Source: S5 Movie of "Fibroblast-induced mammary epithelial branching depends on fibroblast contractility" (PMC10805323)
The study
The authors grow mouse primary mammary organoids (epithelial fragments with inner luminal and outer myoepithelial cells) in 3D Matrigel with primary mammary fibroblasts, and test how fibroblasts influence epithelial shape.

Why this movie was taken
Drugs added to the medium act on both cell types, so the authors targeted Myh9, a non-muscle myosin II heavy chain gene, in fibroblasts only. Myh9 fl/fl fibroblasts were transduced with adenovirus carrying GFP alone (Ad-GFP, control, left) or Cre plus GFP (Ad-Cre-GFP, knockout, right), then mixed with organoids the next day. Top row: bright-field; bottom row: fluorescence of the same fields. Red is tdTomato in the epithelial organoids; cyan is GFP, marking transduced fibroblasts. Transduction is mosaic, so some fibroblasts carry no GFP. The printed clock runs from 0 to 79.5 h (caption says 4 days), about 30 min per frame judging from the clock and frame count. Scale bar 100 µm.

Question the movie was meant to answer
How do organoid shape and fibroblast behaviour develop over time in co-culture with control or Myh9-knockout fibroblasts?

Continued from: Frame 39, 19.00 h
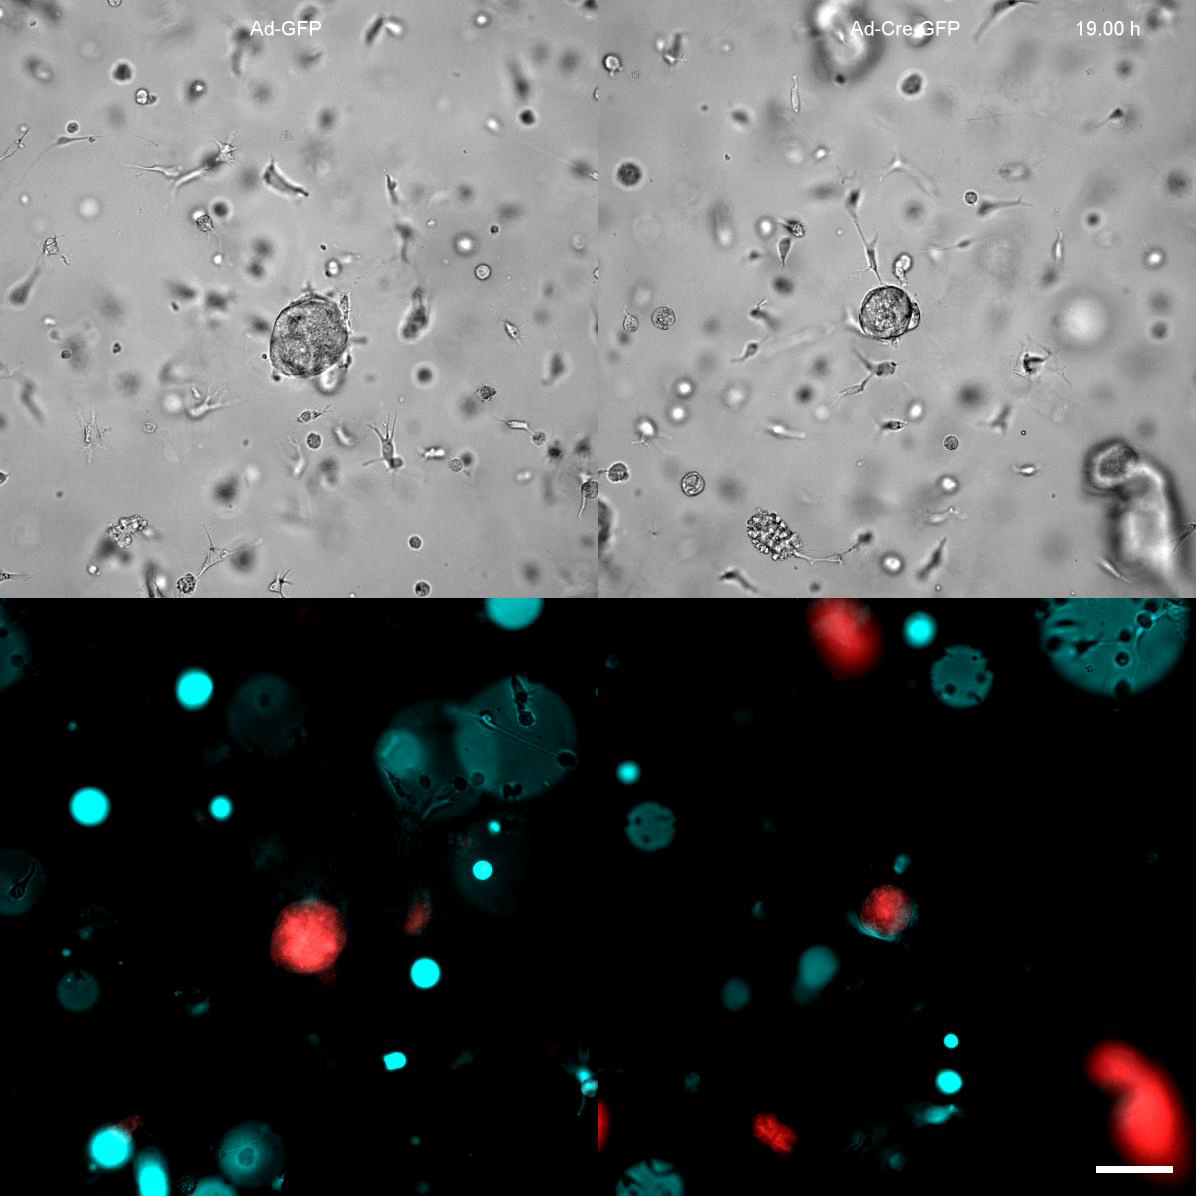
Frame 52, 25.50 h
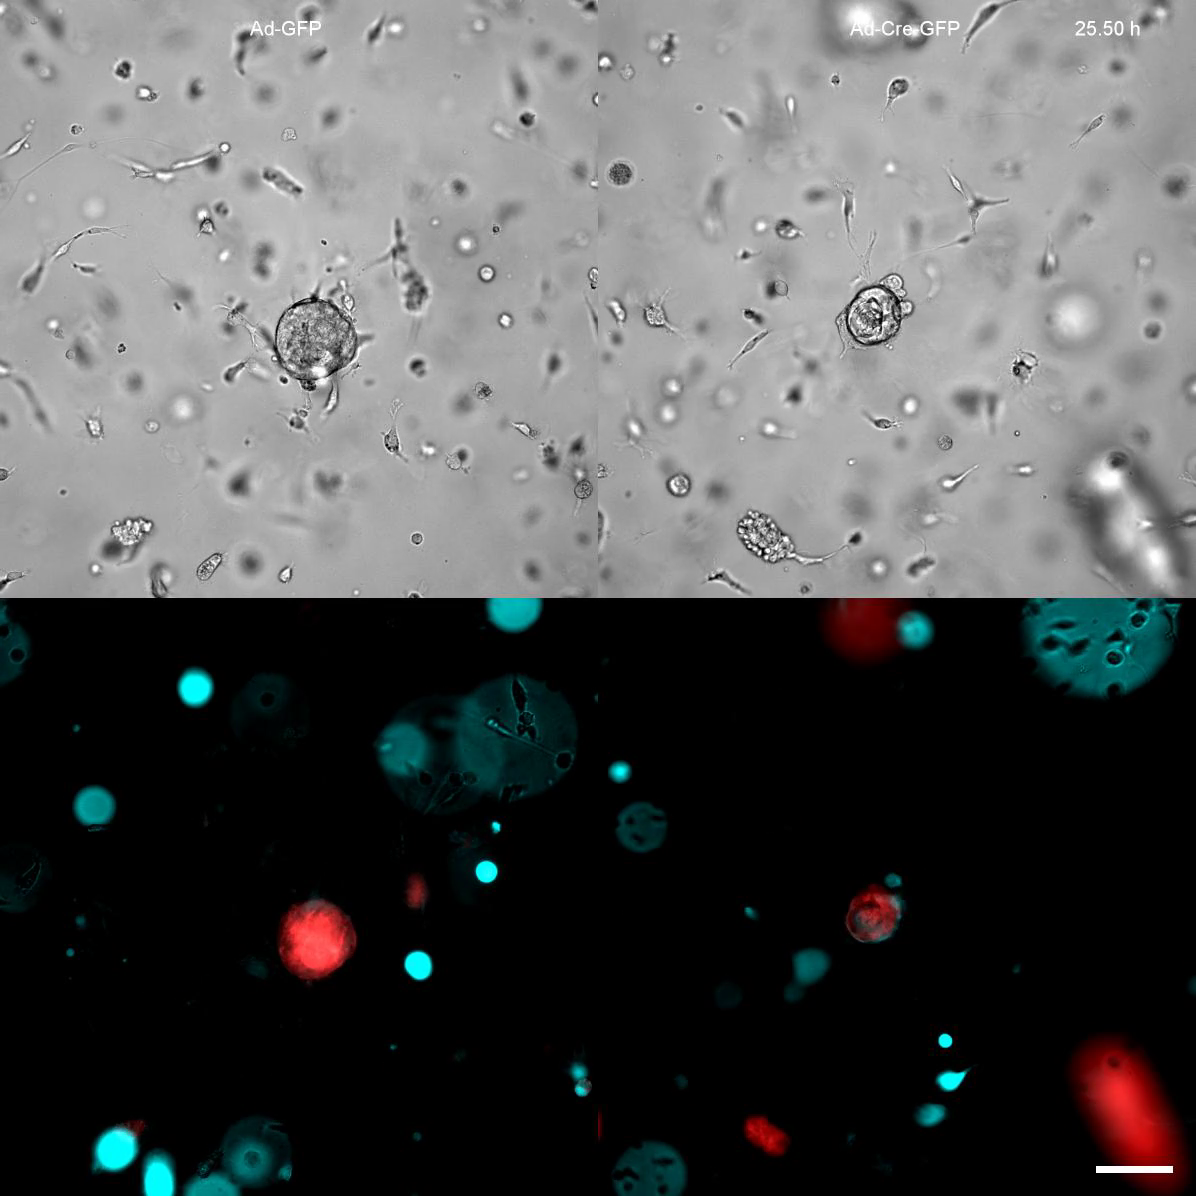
Fibroblasts now gather around the control organoid, while a Cre-exposed fibroblast appears to spread over the knockout-side one. Several elongated cells point radially at the control's rim, processes facing out into the matrix. Most show little GFP, although a faint GFP patch caps one part of the rim, so transduced cells are not clearly favoured. The epithelium beneath has rounded into a smooth sphere about 105 µm across, without buds, so contact has not yet folded it.

On the knockout side, the GFP crescent thins and extends across the organoid's face, probably one fibroblast flattening along the basal surface. Compact cells, some GFP-positive, cling to other parts of the edge. A sharper rim and internal outlines, with patchier tdTomato, could mean a lumen is opening, though overlying cells or focus could mimic this.

The large knockout-side fragment straightens its hooked end by about 23 h, so bigger, more irregular tissue is still compacting after the central organoids have rounded up. A nearby round GFP-positive cell grows a thin process, showing that spreading can start late after Cre exposure.

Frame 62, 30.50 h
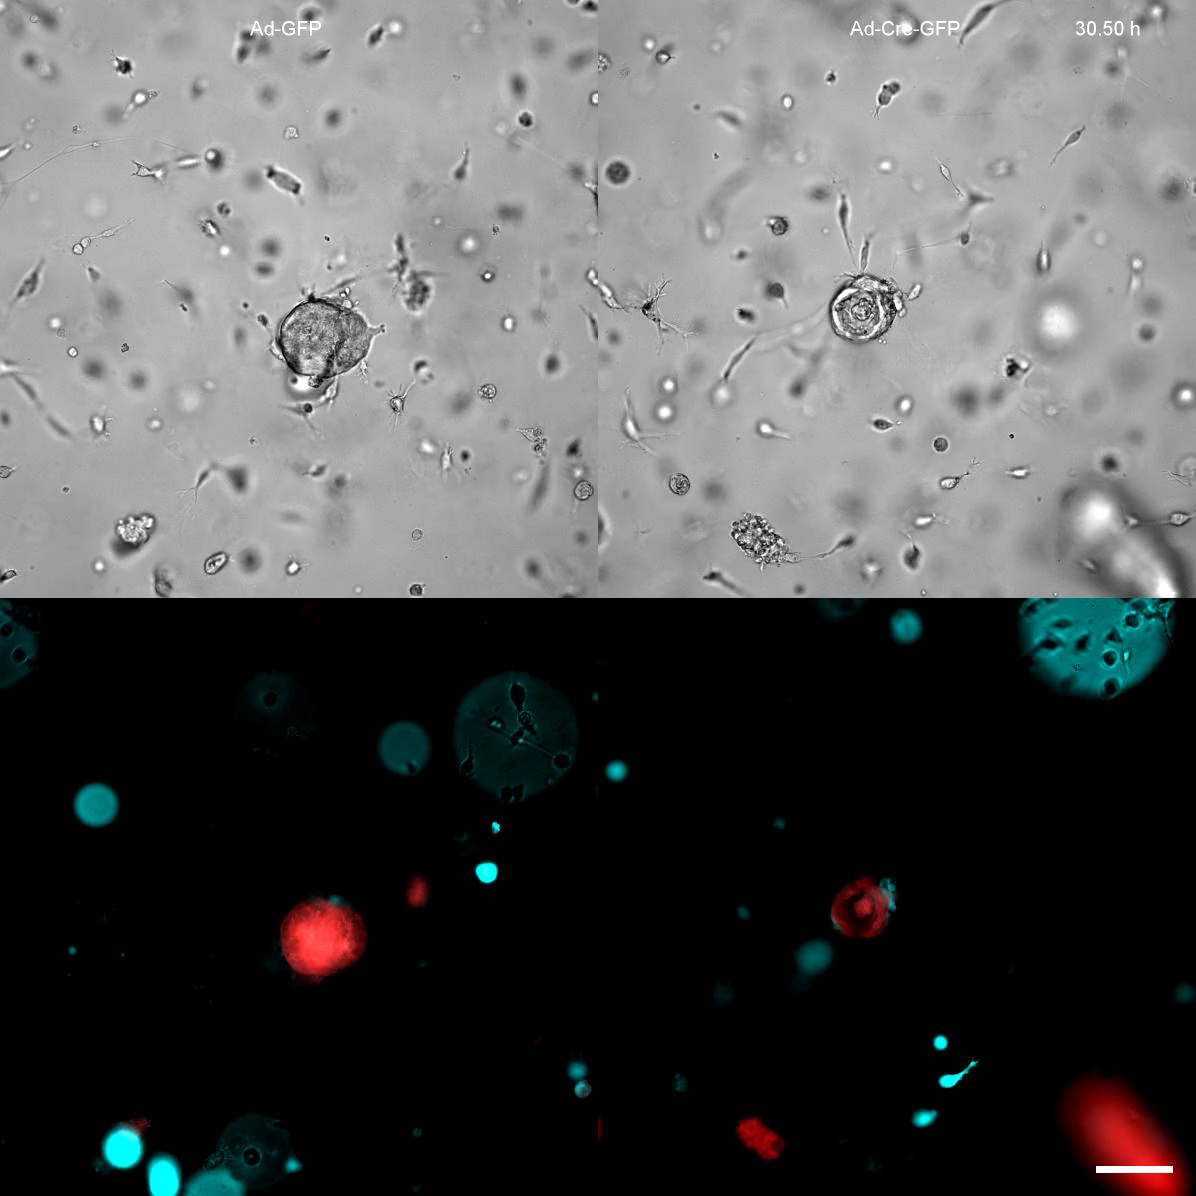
The two epithelia now diverge. The control organoid starts to fold: its smooth sphere bulges on one flank and widens from about 105 to 120–130 µm, with a crease setting off a broad lobe. Fibroblasts cling near the crease's ends, and from about 28 h a GFP-positive patch is distinct on the rim at one of them, so a transduced control fibroblast is probably present as the fold begins. It may be constricting the surface, but growth or unequal epithelial tension could also make the lobe.

The knockout-side organoid stays round while enlarging slightly to 80–85 µm. Its tdTomato resolves into an outer rim, a dark ring and a bright core, strengthening the case for a lumen opening around remaining inner cells. The GFP across its face fades, through thinning, loss or a change of depth, while the compact GFP-positive cells already on another edge become a ragged patch. Nearby, the late-spreading GFP-positive cell elongates its process into a forked tip, so Cre exposure still permits protrusion.

Two bright round GFP-positive control cells abruptly lose their signal, perhaps through lysis or movement out of view.

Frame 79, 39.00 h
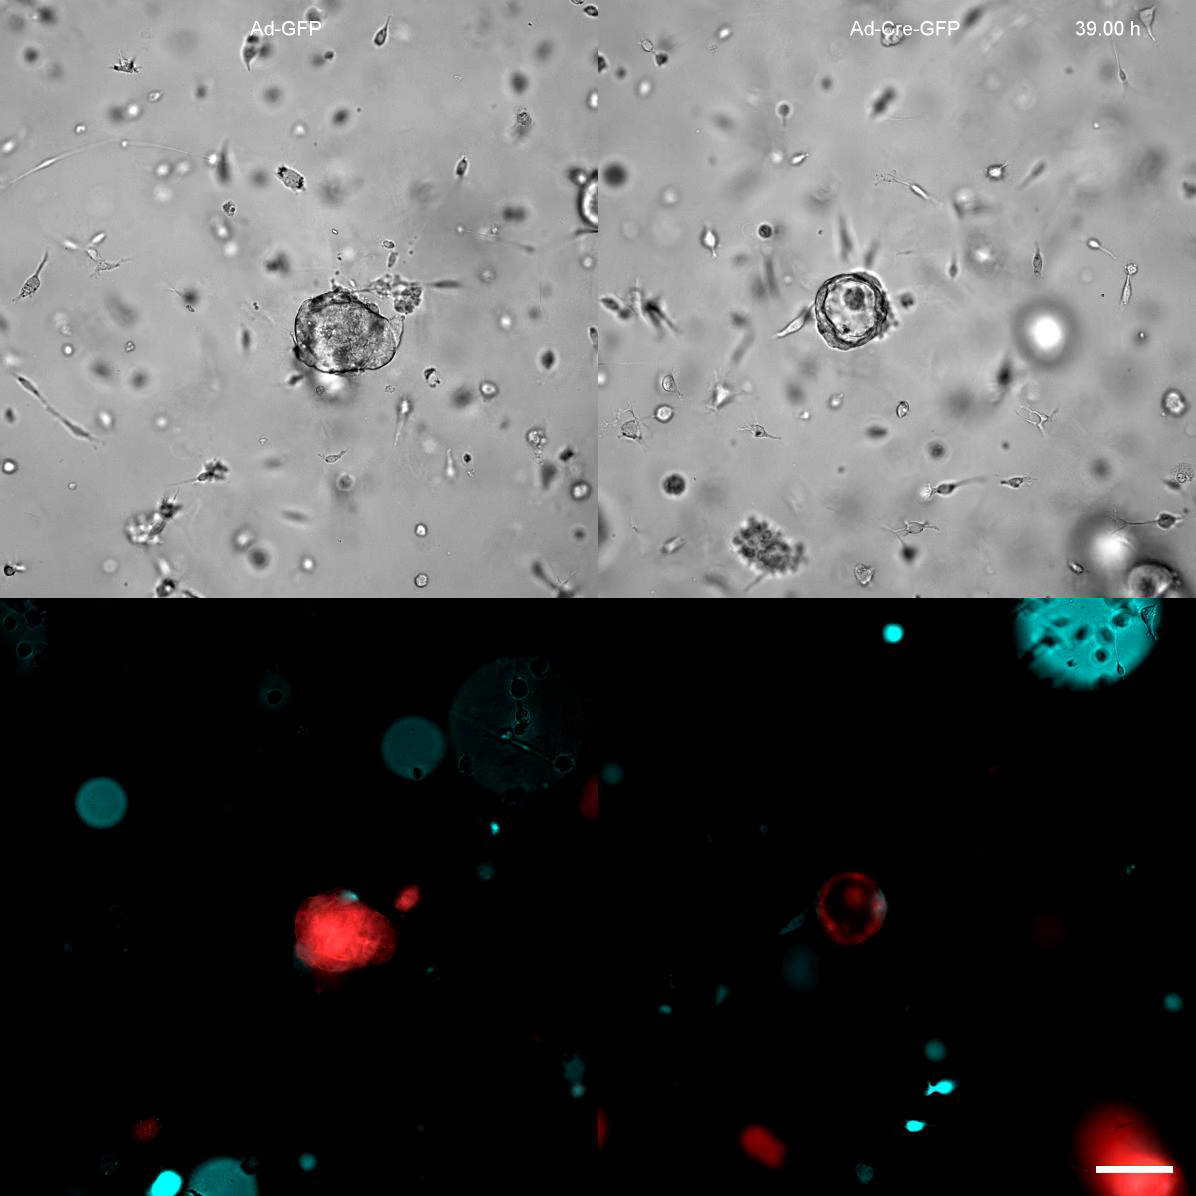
The control epithelium is becoming lobed and drawing closer to a neighbouring tissue fragment, while the knockout-side organoid inflates into a hollow cyst. The control widens to roughly 135 µm and shows no clear hollow, its tdTomato outline now bulging unevenly. The GFP-positive patch brightens and stays on the shoulder between the old sphere and the new lobe, so a transduced fibroblast probably keeps its place while the epithelium swells on one side of it. The gap to the small tdTomato-positive fragment closes gradually, from about 135 to 95 µm between centres, with both sides moving and fibroblasts clustered between them. Those bridging cells show little GFP. They may be pulling on shared matrix, though growth toward the fragment contributes.

The knockout-side organoid reaches about 95 µm and stays round. A thin tdTomato wall encloses a dark, optically clear space with an off-centre inner clump, so a lumen is now convincing. Fluid secretion probably expands it; refocusing at 34 h made it look sudden. A weakly GFP-positive spindle fibroblast touches the wall and GFP persists opposite, without visible indentation. Attachment by Cre-exposed cells is therefore retained without local folding.

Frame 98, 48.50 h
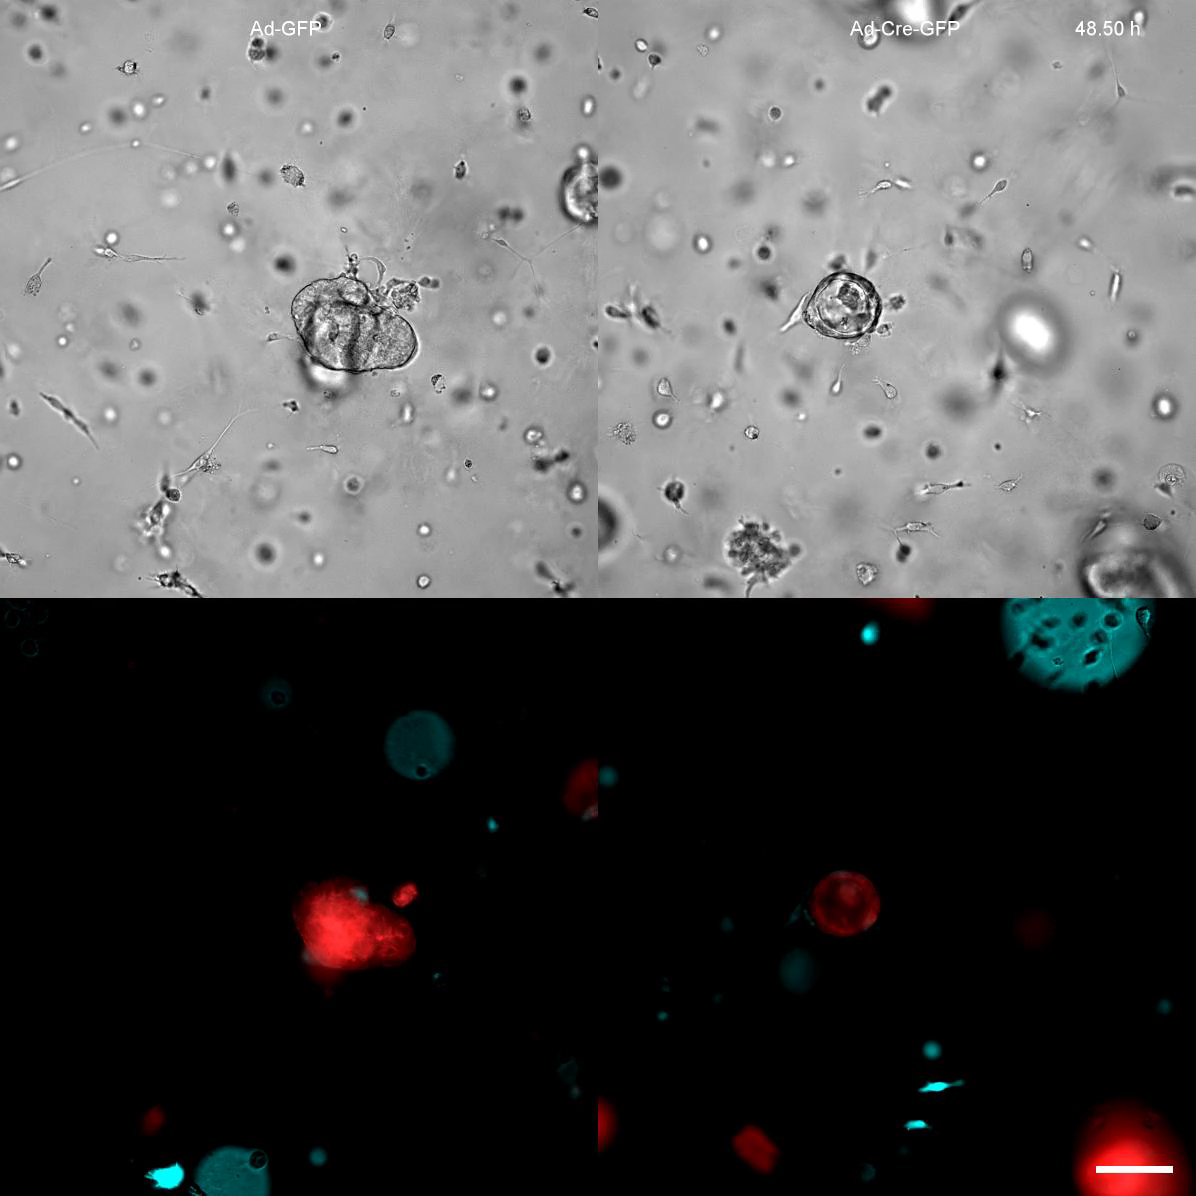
The control epithelium deepens its fold while the knockout-side cyst stops inflating. The control organoid lengthens steadily from about 135 to 165 µm as a second lobe swells outward, and a notch now separates the two lobes, with dark creases crossing the tissue. The GFP-positive patch that marked the shoulder now sits at the notch, and a fainter one lies on the opposite flank. The notch has therefore formed where a transduced fibroblast was already lodged. That fits a contractile cell holding the groove while epithelium grows out on either side, though growth alone could fold it. The small tdTomato fragment hardly moves while the lobe expands toward it, so growth explains this part of the approach better than traction.

The knockout-side organoid remains a round, unlobed cyst, now about 85–90 µm across. A weakly GFP-positive fibroblast still stretches along its flank and others gather nearby, so contact persists without a cleft. GFP on the opposite edge fades, perhaps through cell loss or reporter dilution. Two bright Cre-exposed fibroblasts farther away elongate into spindles, so deletion, if complete, spares polarisation.

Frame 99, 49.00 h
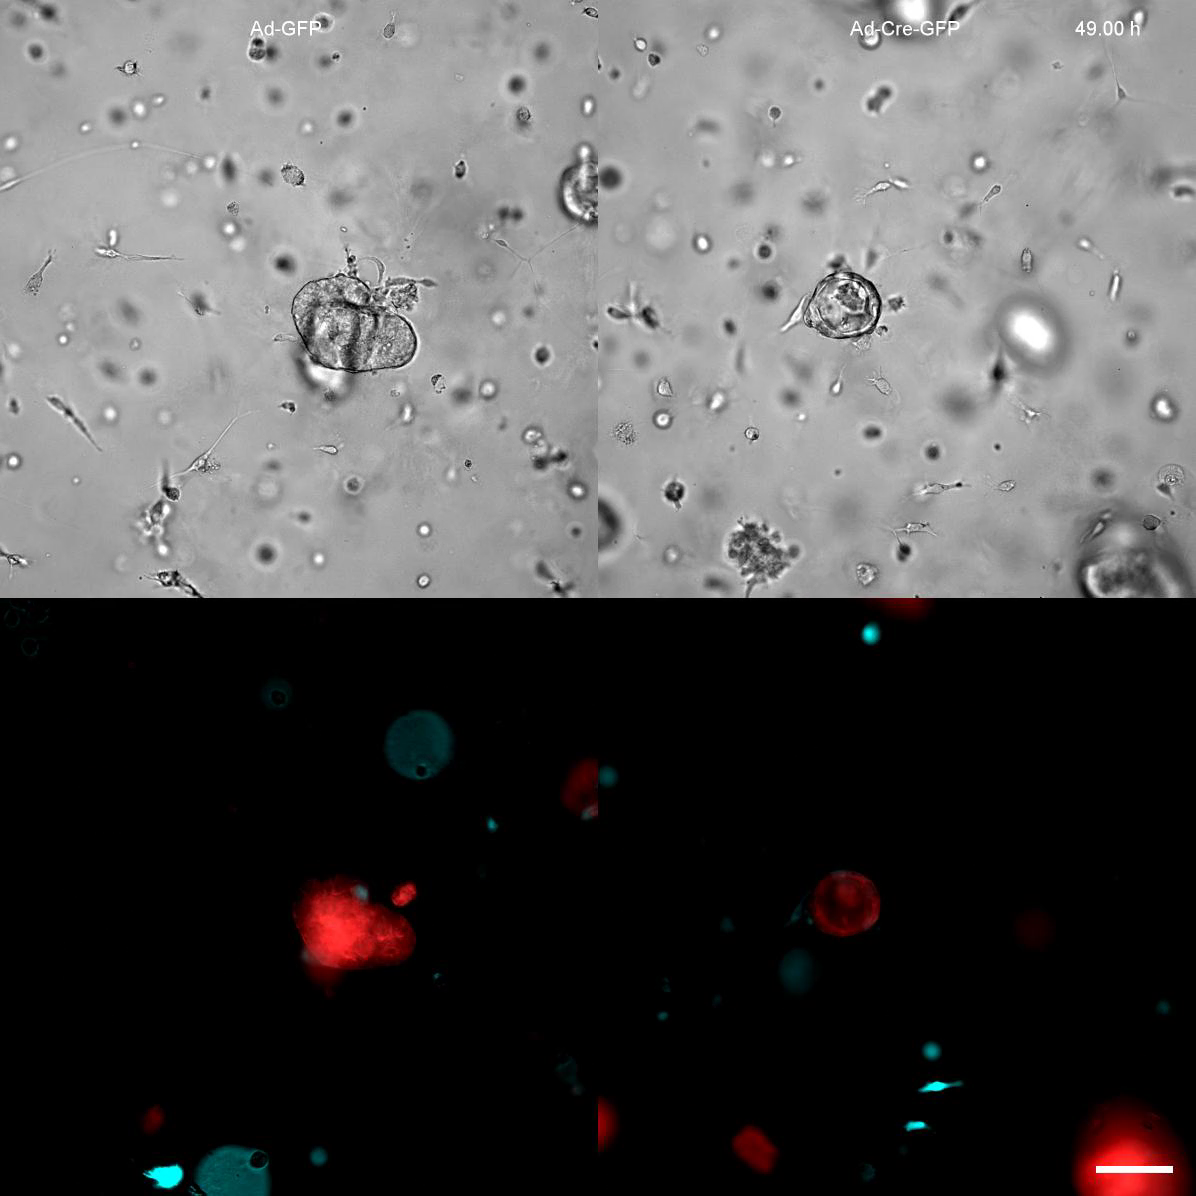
Fibroblasts keep changing shape within this half hour, while both epithelia hold theirs. The control organoid stays two-lobed at about 165 µm with its notch and creases in place. Next to the notch, a cell near the small tdTomato fragment now stretches into a thin strand away from the epithelium. It has no clear GFP, but such a cell could anchor the groove to the matrix. The small GFP patches at the notch and opposite flank persist.

The knockout-side organoid remains a round, thin-walled cyst, with the weakly GFP-positive fibroblast still attached to its flank and no cleft. Nearby, one fibroblast trades its tapered form for several short spikes and another pulls in its processes. Neither shows clear GFP, so this turnover says little about myosin IIA loss.

A strongly GFP-positive knockout-side cell, far out of focus and silhouetting the cells in between, loses its signal within one frame. It may have lysed, releasing cytosolic GFP, or drifted away; gradual dilution would be slower.

